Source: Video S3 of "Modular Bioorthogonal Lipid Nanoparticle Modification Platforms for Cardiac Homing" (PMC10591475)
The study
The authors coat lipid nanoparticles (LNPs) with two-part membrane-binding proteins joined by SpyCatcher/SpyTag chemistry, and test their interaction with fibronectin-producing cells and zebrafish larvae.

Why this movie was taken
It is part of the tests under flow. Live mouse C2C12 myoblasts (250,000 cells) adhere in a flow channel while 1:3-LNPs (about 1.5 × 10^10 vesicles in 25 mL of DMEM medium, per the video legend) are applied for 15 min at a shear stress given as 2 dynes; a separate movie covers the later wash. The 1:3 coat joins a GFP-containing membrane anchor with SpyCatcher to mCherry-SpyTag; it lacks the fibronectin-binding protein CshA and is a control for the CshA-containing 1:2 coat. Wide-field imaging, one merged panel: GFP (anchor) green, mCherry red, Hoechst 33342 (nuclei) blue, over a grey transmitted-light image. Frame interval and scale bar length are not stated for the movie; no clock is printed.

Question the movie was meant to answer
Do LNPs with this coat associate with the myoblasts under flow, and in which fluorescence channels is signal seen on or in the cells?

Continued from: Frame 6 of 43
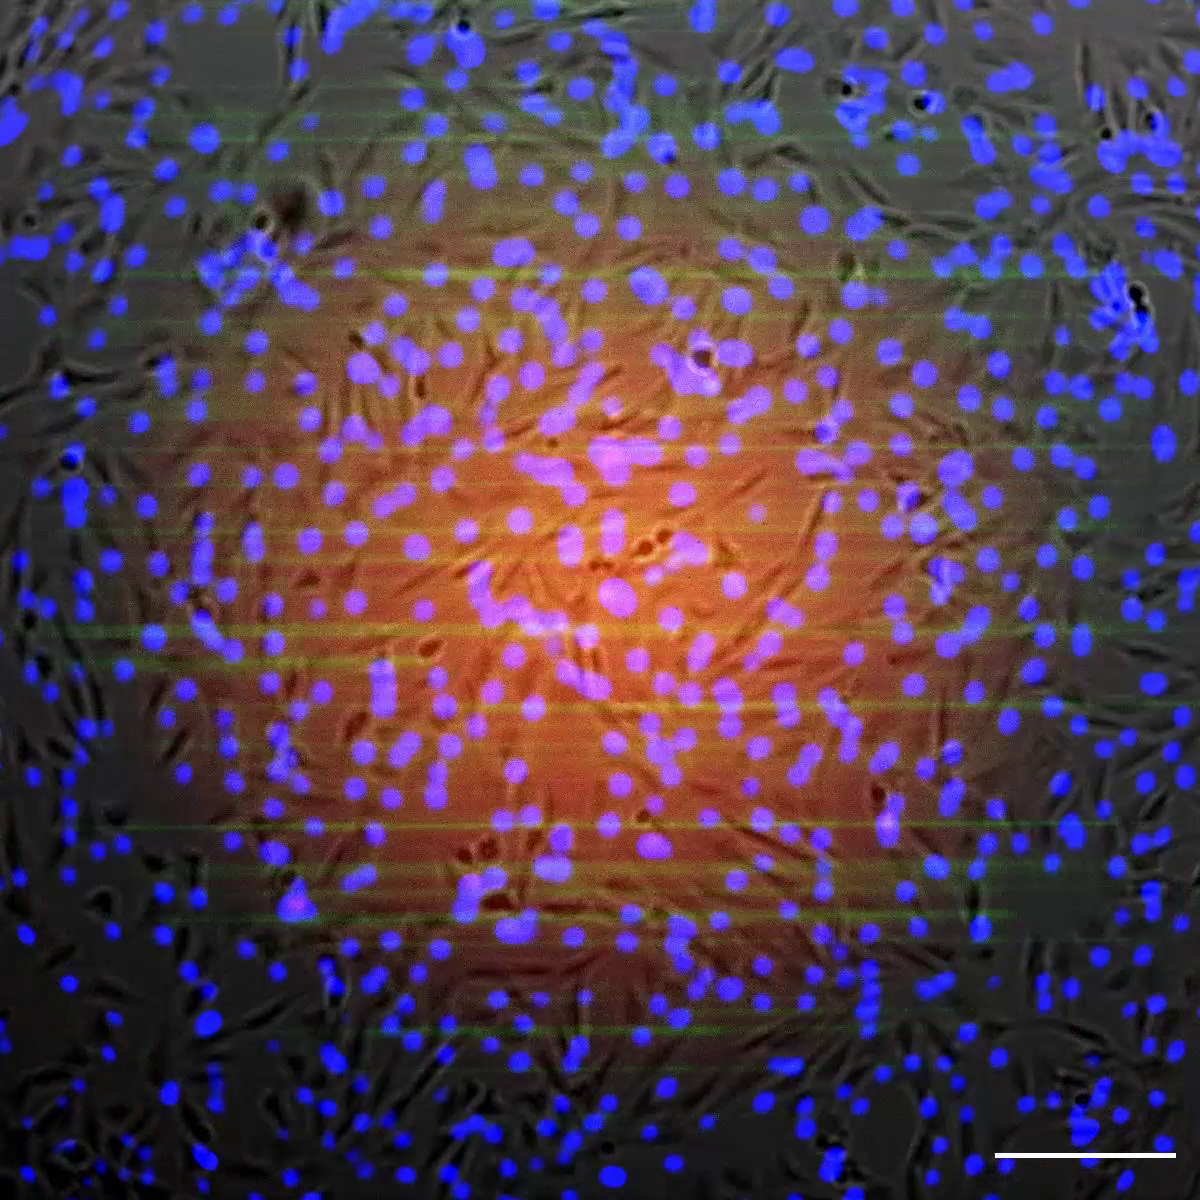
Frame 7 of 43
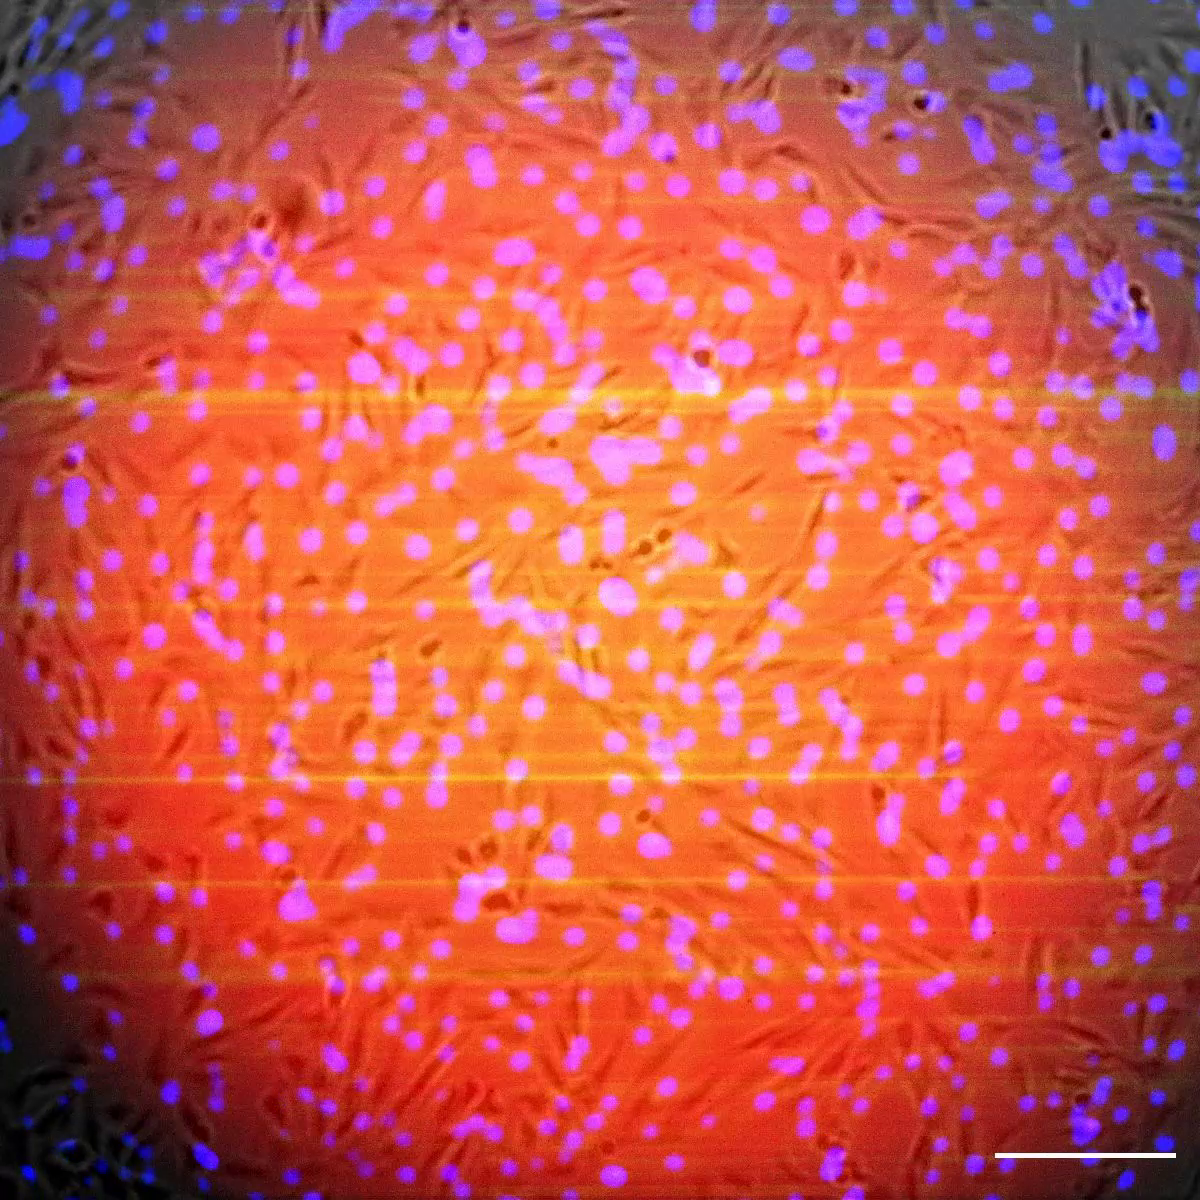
The mCherry signal returns over almost the whole myoblast sheet within one interval, too abruptly and uniformly for lipid nanoparticles accumulating on membranes. Transport through the slow fluid near the cells and attachment should brighten surfaces progressively, but the haze crosses spindle cells and gaps alike, and the dark rounded bodies gain no fluorescent rim. A fresh pulse of mCherry-rich medium is possible. However, fall and rebound in successive frames, ending well above the earlier level, also fit changing exposure or display scaling. GFP haze rises more modestly in the same frame.

GFP streaks take new lanes, including a broad one across the upper-middle cells, without visibly leaving bound bodies behind. They look mixed with mCherry only where they cross the haze, so co-transport of anchor and mCherry remains unproven. The pinkish spot in the lower-left nuclear cluster is now masked, leaving its persistence untestable. Nuclei and cell bodies stay put, showing continued adhesion.

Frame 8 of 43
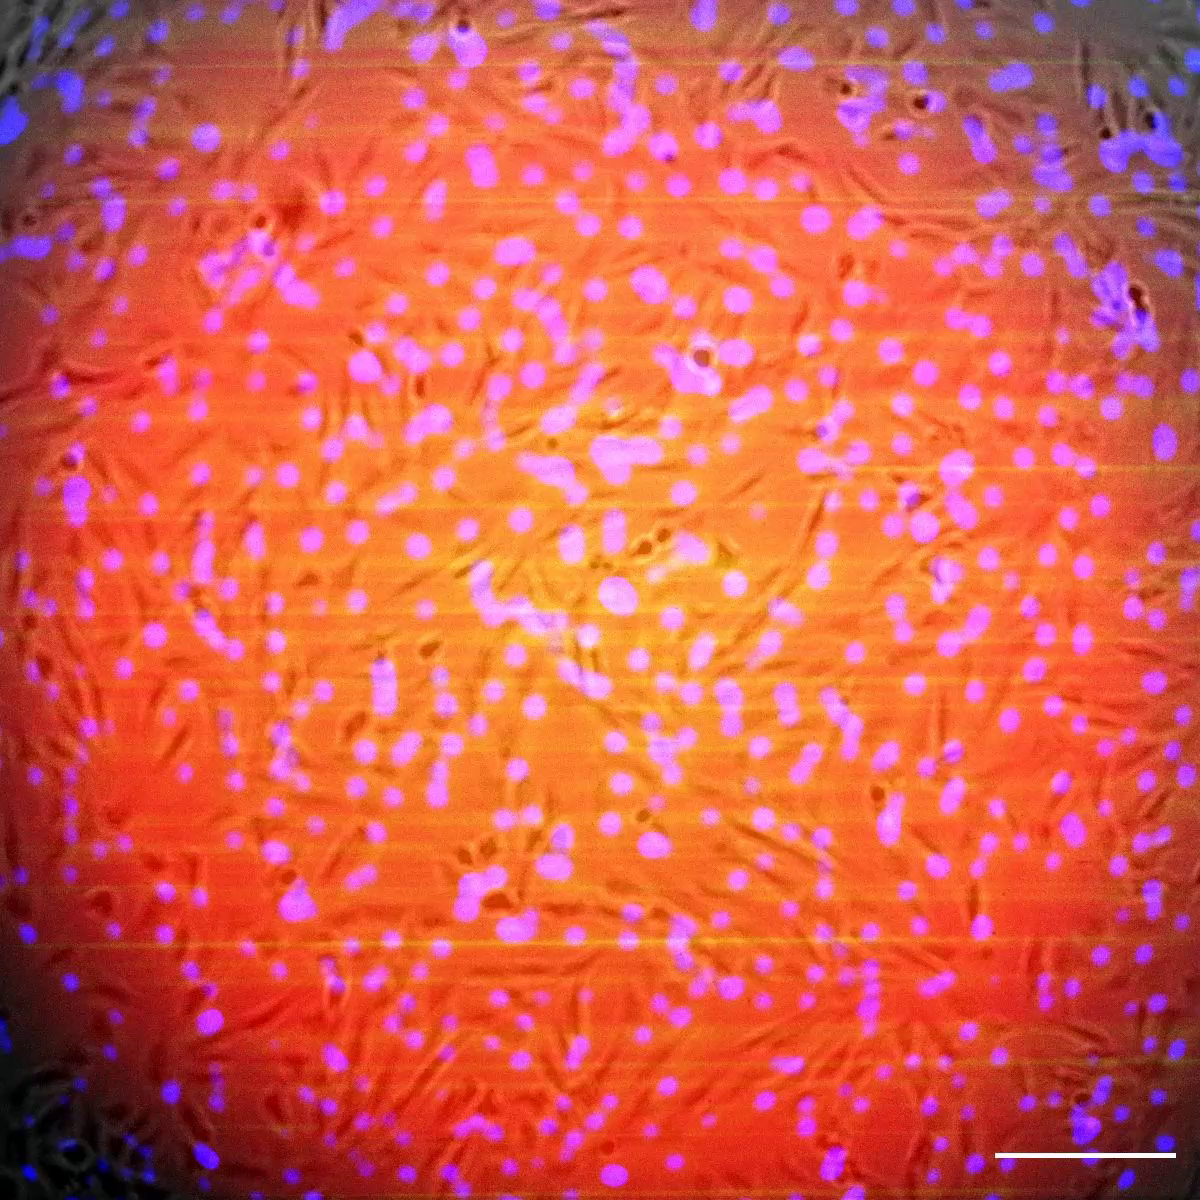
The mCherry signal stays high over the myoblasts for a second frame and strengthens a little over those at the left margin, so the rebound was not a one-frame flicker. mCherry-rich medium still filling the channel would do this, as would a display setting that has stayed changed. Binding is not shown: the elongated cell process near the left margin stays darker than its surroundings instead of gaining a bright outline, although transmitted-light contrast contributes to that darkness.

The broad GFP streak over the upper-middle cells has gone, leaving no visible GFP bodies along its path, as expected for an aggregate carried past above the sheet. Thinner streaks now occupy other lanes. One begins abruptly near a nuclear cluster on the right, but with no bright body at that end it is probably another transit cut by the exposure. Nuclei and spread cells hold position, so adhesion continues to withstand the flow.

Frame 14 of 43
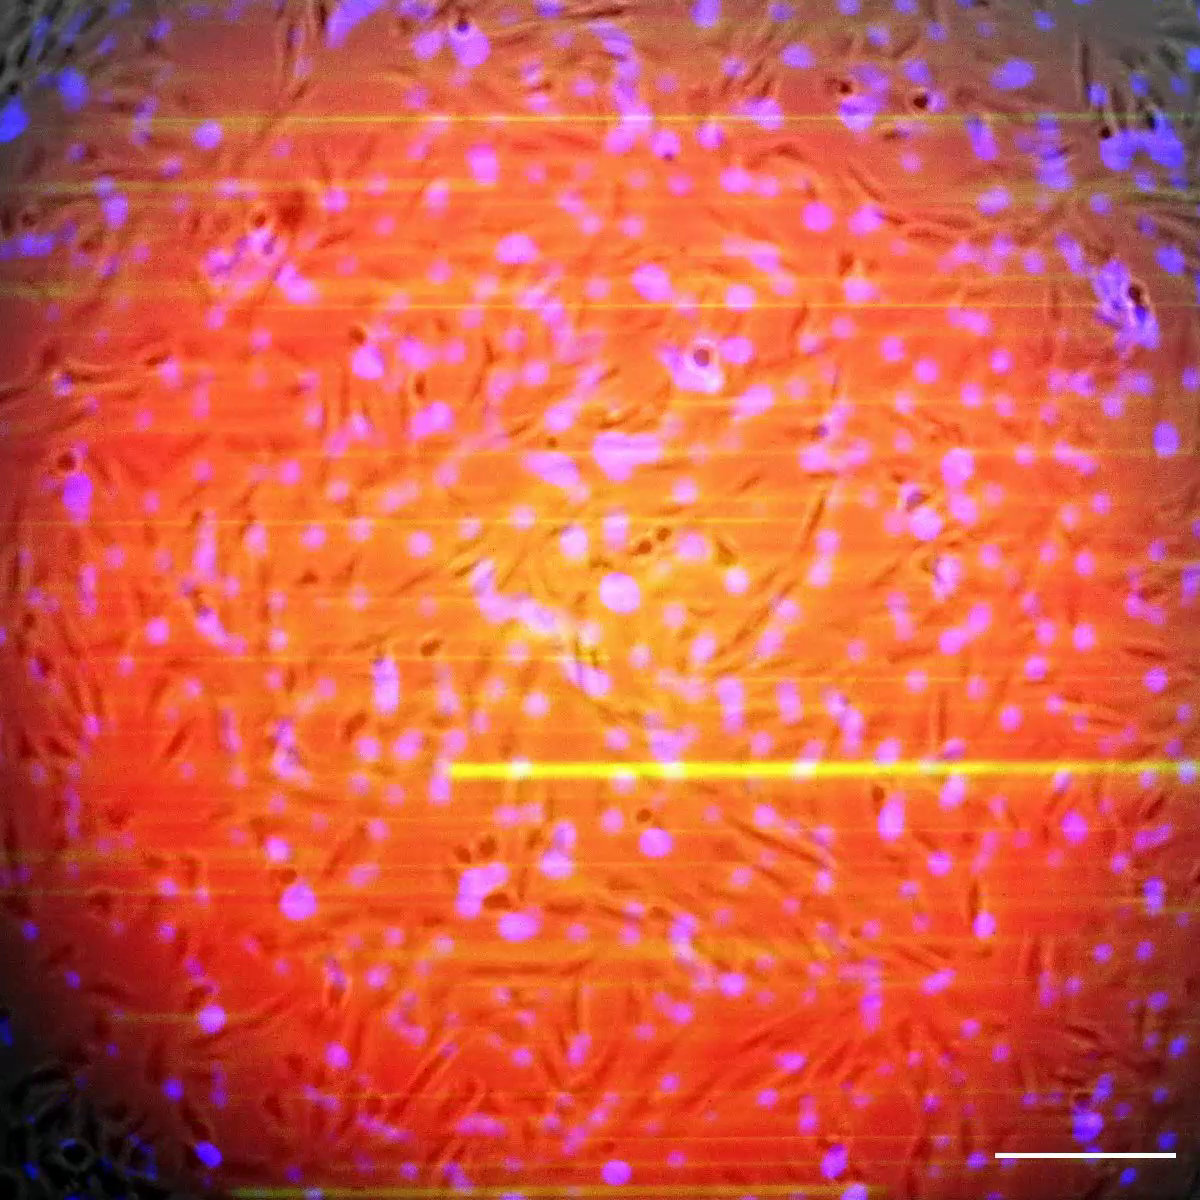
The flow slows briefly and then resumes, and the myoblasts keep none of the large aggregates that drifted over them. Early in the interval the long GFP streaks shorten into about fifty separate dashes of unequal length for one frame. A brief pump lull would do this, with bodies nearer the cells moving more slowly in a laminar profile; a shorter exposure is the alternative. Lower shear should favour contact, yet once long streaks return no GFP bodies remain along those paths.

A weaker signal behaves differently. Between streaks, GFP is now slightly brighter over cell-covered areas than over neighbouring cell-free gaps, by about twice the margin of the first frames. This could be the first sign of unresolved particles or free anchor collecting on cells, though the effect is small and the focus is softening.

The brightest streak now starts abruptly mid-sheet, probably an aggregate cut by the exposure. Streaks turn mainly GFP over the upper-right cells, where mCherry haze is weak, so their mCherry appearance elsewhere is largely overlay. The mCherry haze stays broad without cell outlines. Hoechst signal fades across the sheet, which fits bleaching and defocus, and nuclei hold their positions, so adhesion survives the change in flow.

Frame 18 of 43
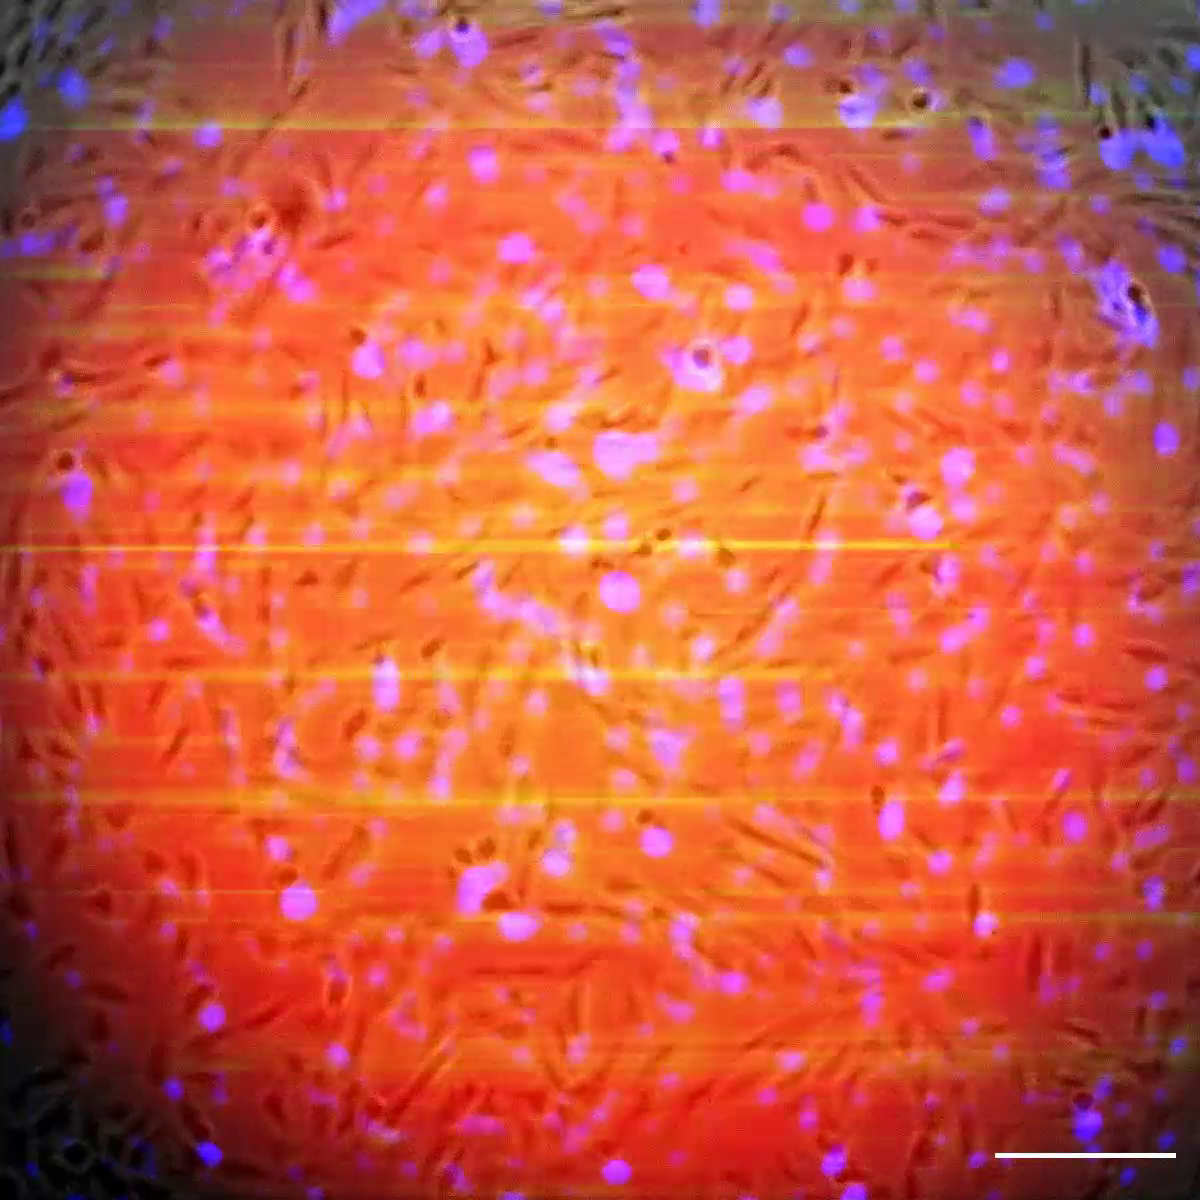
Coated material reaches the myoblasts unevenly, and a faint GFP signal is now building up in the pattern of the cells. The conspicuous GFP streak that began abruptly mid-sheet is gone by the next frame, with no bright body left at its end, which supports transit cut by the exposure. GFP streaks then thin out, return, nearly vanish and finally return as several broad bands. This probably reflects chance arrival of aggregates or clumps in the feed, with the broadest blurred because they travel well above the cells.

The near-absence of streaks just before the current frame gives a clearer view. No GFP bodies stay on the spindles or rounded bodies, but the remaining GFP is not wholly uniform: cell-covered areas exceed cell-free gaps by roughly two to three times the early margin. That fits unresolved particles or free anchor held at the cells better than labelled medium, which should cross gaps equally. Defocus blurs any membrane outline, so surface and internal signal cannot be separated. mCherry shows no matching pattern where it is not saturated. Nuclei and cell bodies keep their positions, so adhesion holds.

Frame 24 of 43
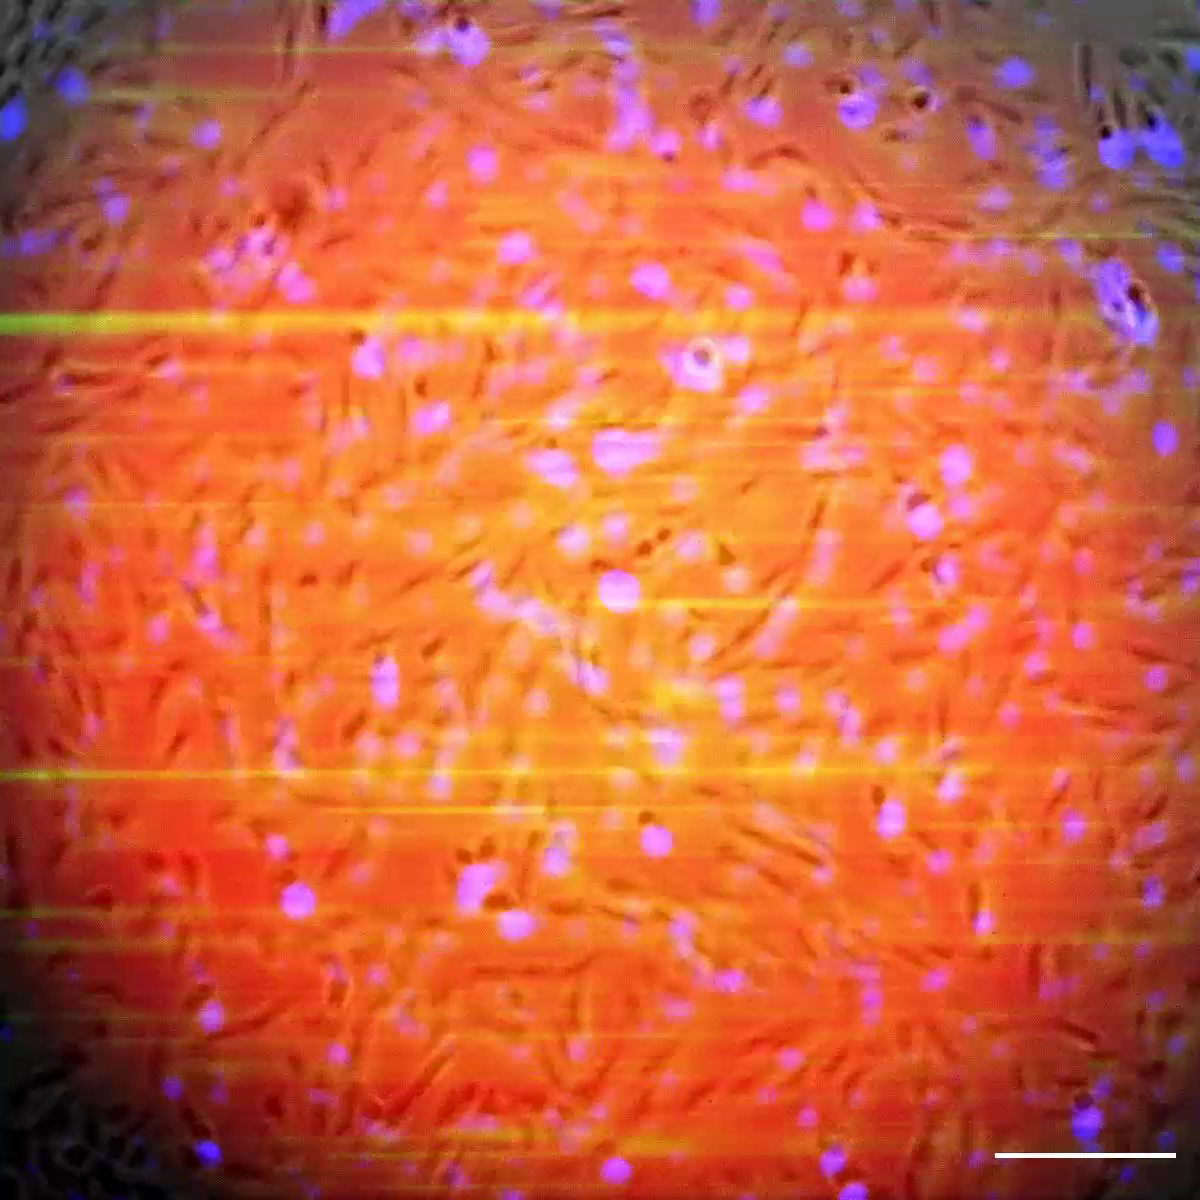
The shear now removes a weakly attached cell from the otherwise stable myoblast sheet. Near the left margin, a dark rounded body with a bright Hoechst-stained nucleus stays put for most of the interval, then vanishes within one frame, leaving only a dimmer nucleus that probably belongs to a flat cell beneath it. Such an abrupt loss fits detachment, since fading or migration should be more gradual. Rounded cells have little contact with the substrate and stand further into the flow. This one was probably dying, though division also rounds cells and viability was not measured.

The flattened neighbours stay in place. GFP continues to gain slightly over cell-covered areas relative to cell-free gaps, while mCherry does not, so slow association of anchor-bearing material with cells remains the better reading even though no sharp membrane outline can be seen in this soft focus. Two strong GFP streaks starting mid-sheet disappear without leaving bodies at their ends, again fitting transit. The broad new streak across the upper-left cells looks mainly GFP at the margin, where mCherry haze is weak, which supports the overlay reading.

